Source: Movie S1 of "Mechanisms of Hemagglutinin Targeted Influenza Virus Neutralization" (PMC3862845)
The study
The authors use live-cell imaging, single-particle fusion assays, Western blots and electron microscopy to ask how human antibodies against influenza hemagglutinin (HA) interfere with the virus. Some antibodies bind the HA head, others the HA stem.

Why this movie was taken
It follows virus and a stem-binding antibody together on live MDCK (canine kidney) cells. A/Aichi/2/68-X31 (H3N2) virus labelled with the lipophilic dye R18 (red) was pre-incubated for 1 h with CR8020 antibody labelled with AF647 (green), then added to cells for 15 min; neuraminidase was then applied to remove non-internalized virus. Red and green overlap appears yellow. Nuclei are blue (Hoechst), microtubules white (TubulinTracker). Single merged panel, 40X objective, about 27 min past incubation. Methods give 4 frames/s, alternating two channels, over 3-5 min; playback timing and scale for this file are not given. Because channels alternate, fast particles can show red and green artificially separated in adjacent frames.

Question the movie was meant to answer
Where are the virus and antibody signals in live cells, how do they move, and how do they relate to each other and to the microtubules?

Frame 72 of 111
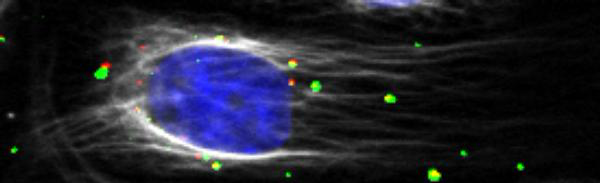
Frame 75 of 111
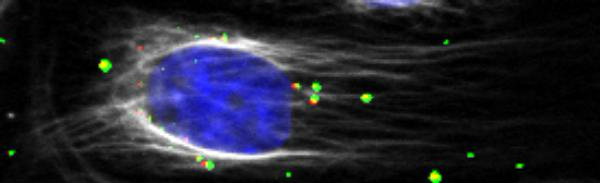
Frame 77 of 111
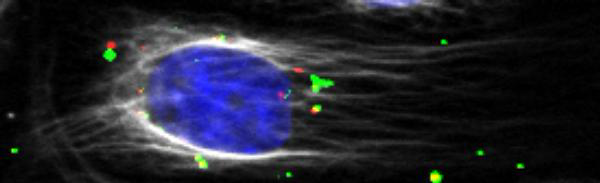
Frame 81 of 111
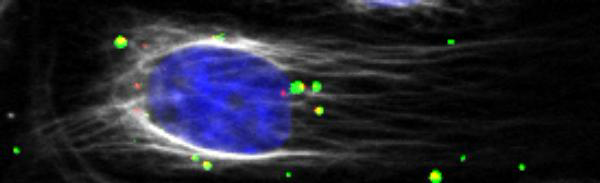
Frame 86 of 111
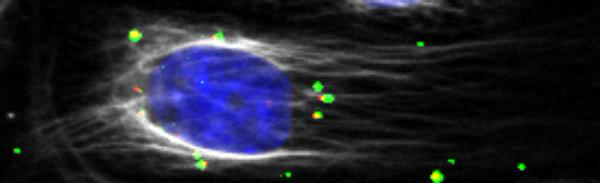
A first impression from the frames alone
One slow R18 spot seems to leave its antibody behind, which imaging delay does not explain. In the frames this spot carries R18 with weak CR8020 at the nuclear edge (70-76). At 77 small CR8020 specks lie beside it. From 79 to 82 R18 sits almost still over the nucleus with no clear CR8020, and a faint R18 spot is still there around 95-100. For other cargo, R18 and CR8020 reunite at pauses, as an alternating-channel delay predicts. Here no reunion is seen during a pause. Inference: this could be virus that shed or sorted away from antibody, R18 transferred to endosomal membrane, a poorly coated virion that only passed near a CR8020 spot, or a spot at a depth where the two channels focus differently. It is the best candidate in the movie for real separation of virus and antibody.

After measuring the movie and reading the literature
Virus spot losing its antibody: a flickering signal
A virus spot that seems to leave its antibody behind beside the nucleus shows antibody again, right on the spot, a few frames later, so the gap is best read as a weak antibody signal dropping below what the movie can show, although a partial loss of antibody cannot be ruled out.

Untested first: without raw channels, depth or a second virus label, no movie here can prove why the antibody signal vanishes. What can be tested is whether it vanishes for good. It does not.

I removed the still background and followed one spot. At frames 70-76 it carries strong R18 (virus membrane dye) and weaker CR8020 (antibody). At 77-78 CR8020 specks lie to its right. Then R18 sits almost still, and CR8020 is absent at 79 and nearly so at 83. So far the reader is right.

The key claim, no reunion during a pause, fails. At frame 84, with R18 still in place, CR8020 is back exactly on it (peak 69); at 96 it is one pixel from the faint R18 spot (peak 54). That is 2 of 20 usable frames after 78, where chance predicts at most 0.016. In two movies with non-binding antibody, 3,216 R18 detections never show green above 42.

Two of twenty is also few. Green was visible in 7 of 7 frames at 70-76, so the displayed ratio truly fell, and at this R18 brightness few nuclear spots lack green. Partial loss of antibody stays possible.

Drop-out is nevertheless common here. Before the gap, green on this spot swung between 59 and 207 while R18 stayed within 8%. On slow, isolated spots green is lost and regained 10 times in 67 tracks, and 11 times in 76 in the H1N1/CR6261 movie, though some gaps share a spot. A near-still antibody object almost vanishes at frame 64 and returns. Dim green spots are narrower than dim red ones, suggesting a display floor. A depth change is only inferred; R18 width hardly changed.

The 77-78 specks lie where measured channel lag and fixed offset would put them. Delay does not explain 79 or 83.

The spot at 95-100 may be another object: R18 drops from 145 to 39 with an 8-pixel step at 84-85 and is lost at 91-92 and 94. Only the return at 84 is secure.

In S2, one R18 spot over a nucleus stays antibody-free for 39 frames and never regains it. It could be unlabelled virus; it does not support flicker.

The source paper shows joint transport and warns of artificial colour separation, but does not describe this spot. Searches found no paper showing stem antibody leaving single influenza virions in live cells, and this track does not show it either. Verdict: detection artefact, about 70%.

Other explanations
1. Partial antibody loss or sorting, with some left: the ratio did fall and stayed low. Not excluded; about 10%.
2. Sparsely coated virion beside an antibody-positive particle at 69-76: they moved together for 7 frames with offsets mostly under 3 px, which speaks against it; about 7%.
3. R18 moved into endosomal membrane, or dye and virus parted: no R18 burst or spread seen; R18 falls at 84-85. R18 can be carried between membranes in yeast. About 4%.
4. Track mix-up: a large CR8020 particle passes at 80-81 and could have left or taken material; identity across 84-85 and 91-95 is uncertain. About 6%.
5. Complete shedding with nothing left: contradicted by green on the still spot at 84; about 2%.
6. Bleed-through or compression making the returning green: against it, S3/S4 maxima 42 and 29, with the caution that display scaling may differ between movies, and a chance expectation of at most 0.016 hits within S1. About 1%.
Bleaching: summed R18 falls 44% and summed green rises 29% by frames 97-102, the wrong direction to create the gap.

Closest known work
Nearest, opened: PMC3862845 (source): same movie; reports joint transport and blames colour separation on channel delay; does not describe green drop-out on a still spot. PMC4626144 (opened at the fusion-assay passage): R18/DiOC18 influenza entry with an antibody; no labelled antibody followed on single virions. PMC12967523 (opened at passages): R18 moves between membranes in yeast; not virus. Abstracts only: PMC2904772 (VSV matrix and nucleocapsid separate at uncoating), PMC11187536 and PMC3946383 (antibody release from trypanosome or herpesvirus antigen in endosomes), PMC7920521 (multicolour calibration). Seven searches found no paper showing stem antibody leaving single influenza virions in live cells. What is left as new: nothing biological; only a caution that weak antibody signal drops out in these movies even without motion.

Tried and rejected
Delay alone: fits 77-78, rejected for 79 and 83. Defocus by a wider R18 spot: tested, not shown. Bleed-through: tested against S3/S4 and by chance. Antibody bleaching: rejected.
First flicker count (22 gaps in 65 S1 tracks, 29 in 98 S2) could include crossings, so it was replaced by slow isolated tracks (10 in 67; 11 in 76); several of those gaps come from the same few spots, so they are not independent.
Results against my reading: green-free spots are commoner over the nucleus only for R18 peaks 30-100 in S1 (0.40 v 0.18, 0.21 v 0.10) and disappear above 100; in S2 the excess holds for 60-200 but is absent for 30-60 (0.18 v 0.20). Terminal green losses also occur: 1 in S1 on isolated tracks, 3 in S1 and 4 in S2 on all tracks.
S2 spots over the nucleus: spot 1 goes from CR6261 131 at frame 2 to 19 at frame 13, next to a large green patch that may contribute, and the track is lost after that; spot 2 keeps R18 51-220 with green 15-37 throughout frames 1-39 and never regains antibody, so it is not an example of flicker. An earlier S2 track in a check jumped between spots and was discarded.

